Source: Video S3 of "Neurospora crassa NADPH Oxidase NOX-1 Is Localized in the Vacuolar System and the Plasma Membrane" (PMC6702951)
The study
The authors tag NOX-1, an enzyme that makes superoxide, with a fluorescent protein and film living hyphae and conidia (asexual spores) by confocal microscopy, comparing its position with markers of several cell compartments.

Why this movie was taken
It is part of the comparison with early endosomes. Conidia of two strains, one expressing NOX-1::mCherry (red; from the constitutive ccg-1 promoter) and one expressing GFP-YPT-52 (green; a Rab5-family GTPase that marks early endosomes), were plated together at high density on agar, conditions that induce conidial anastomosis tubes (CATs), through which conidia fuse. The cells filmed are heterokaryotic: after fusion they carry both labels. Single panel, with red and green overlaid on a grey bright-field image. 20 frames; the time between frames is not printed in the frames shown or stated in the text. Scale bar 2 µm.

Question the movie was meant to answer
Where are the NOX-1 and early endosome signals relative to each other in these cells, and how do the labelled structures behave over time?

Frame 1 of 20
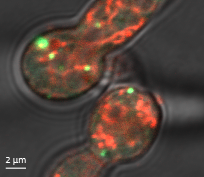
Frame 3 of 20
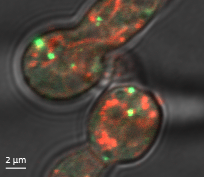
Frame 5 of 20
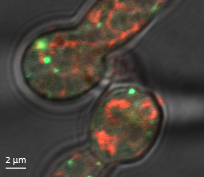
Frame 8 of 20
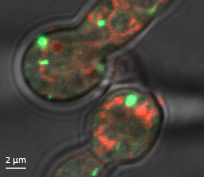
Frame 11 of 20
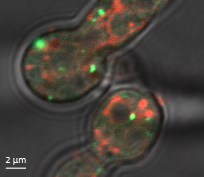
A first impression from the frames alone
A vacuole-like NOX-1 body and the large YPT-52 endosome stay paired, move together, then separate. Seen: a dark round body about 1 µm wide, with weak NOX-1 signal inside, lies beside the large YPT-52 endosome through frame 12. At frame 13 both have moved toward the outgrowth, and the endosome now lies above the body rather than beside it. The endosome's rear lobe stays against the body in frames 14-16 while its front enters the neck, and by frame 17 they are apart. Inference: the pair rotated as well as moved but kept contact, which fits a tether or docking site under motor pull better than bulk flow, because the small punctum at the opposite cortex did not move. NOX-1 on a vacuole-type organelle in long contact with an early endosome could deliver oxidant or exchange cargo without sharing a membrane.

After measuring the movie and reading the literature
Long endosome–NOX-1 contact, already described by authors
In one fungal spore a bright endosome stays beside a round body carrying NOX-1 for several seconds, both shift the same way once by different amounts, and they then part; the authors already described the long contact and its release, and the tracks do not show a firm link.

The first reader saw a round NOX-1 body and the large YPT-52 endosome stay side by side, move together and part, and inferred a tether. The sequence is largely present, in one pair; the tether is not shown. Tests that would settle it (depth, many pairs, motor loss) cannot be run on these files.

The body is real: about 1 µm wide, dark in the grey layer and red above the cytoplasm, visible as a dim disc in fluorescence-only panels of Fig. 4B. That it is a vacuole is inference; round NOX-1 bodies are common in the paper's other images. By green mask the endosome lies within about 0.3 µm of the body's edge in 14 of 16 frames. In frames 5 and 6 the line-profile gap is 1.0 and 0.75 µm, and the endosome is out of focus then. Continuous contact is not shown.

Between frames 12 and 13 both move toward the outgrowth, the endosome by 3.0 µm and the body by 1.6 µm, while their bearing turns about 90°. The endosome's signal is the same before and after. One frame later it moves another 1.2 µm and the body stays: the body shared one of two large steps. They are still close through frame 16, and apart at 17. The body then seems to go back: a smear at 17, a red disc near its origin at 18.

A stiff tether should make small steps agree. In frames 1-12 correlations are 0.14 and -0.64; an injected tether gives about 0.94 and 0.77 in the same test. A slack link remains possible: the two left in the same interval, and a spot 2.4 µm away did not. The reader dismissed flow because a far cortical spot stayed still. It did, and there was no whole-cell shift, but my local flow map was too noisy to exclude a local stream. I favour loose apposition with shared or mechanical displacement, about 0.6.

No other movie has both labels. The paper already reports that this upper contact 'is maintained for a longer time and finally released', with arrows on this endosome. Left over is one unequal joint step and an apparent return. Organelle movement driven by early endosomes is known in Ustilago, and Neurospora prevacuolar compartments carry NOX without Rab5. Nothing here tests oxidant delivery or cargo exchange. Low interest.

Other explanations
1) Slack tether or docking, about 0.18. For: persistence, simultaneous departure, close again after the jump; a faint green punctum about 2.4 µm away did not shift at 12→13 ((61,68)→(59,67)), so the shift was selective. Against: gap at 5-6, body leaves alone, one event. A stiff tether is disfavoured by a check (about 0.02).
2) Local stream or shared track, about 0.15. For: conidium texture changed more at 12→13 (zero-shift correlation 0.62) than in the neighbouring intervals (0.82, 0.83), but later intervals fall as low as 0.41. Against: median patch shift 0; far and mid-cell puncta fixed. A local patch map along the path was incoherent, so it neither shows nor excludes a local stream; the fixed far punctum cannot exclude one either.
3) Different endosome at frame 13, about 0.03. Against: conserved signal, old one gone.
4) Body is a pigmented or lipid granule with autofluorescence rather than a NOX-1 vacuole: not excluded (separate question from 1-3). A second dark, faintly red, nearly static body lies near the neck (R-B 20-41 from frame 7 on).
5) Drift, saturation or splice: do not explain the jump.

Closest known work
Nearest, opened: PMC6702951 (source). Same movie and contact, maintained then released. Left as new: one unequal joint step and the body's apparent return.
PMC4148197 (opened, passages): motile Rab5 endosomes in fungi incl. N. crassa, and delivery to vacuoles; no such pair in the passages read.
PMC4895713 (opened, passages): in U. maydis, peroxisomes and lipid droplets move through early-endosome motility; cites hitchhiking. Similar co-movement, other organelles and organism.
PMC10124863 (opened, passages): N. crassa prevacuolar compartments contain NOX, lack Rab5, change within seconds.
PMC5415202 (opened, passages): U. maydis; vacuoles mainly static, endosome maturation.
PMC5176036, PMC9882315 (search openings only): peroxisomes and Woronin bodies hitchhike on early endosomes.
PMC4674278: could not be opened.

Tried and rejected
Pooled step correlation (x r=0.84) looked like coupling but is 0.31 without the jump and 0.17 in frames 1-12 (integer positions; 0.14 with subpixel body positions). A small endosome near the body in frames 1-9, used as a control, was also uncoupled (body r -0.14, 0.32), so the large endosome is no more coupled than a neighbour. Patch matching, global and local, was too noisy near the rear to decide local flow. Line-profile gaps are biased upward by display bleed of green into blue and by aiming at the endosome centre (frame 14: 0.6 µm by profile, about 0.1 µm by mask), which favours the reader there; both methods agree on the gap at frames 5-6. The injected tether assumed independent Gaussian noise.

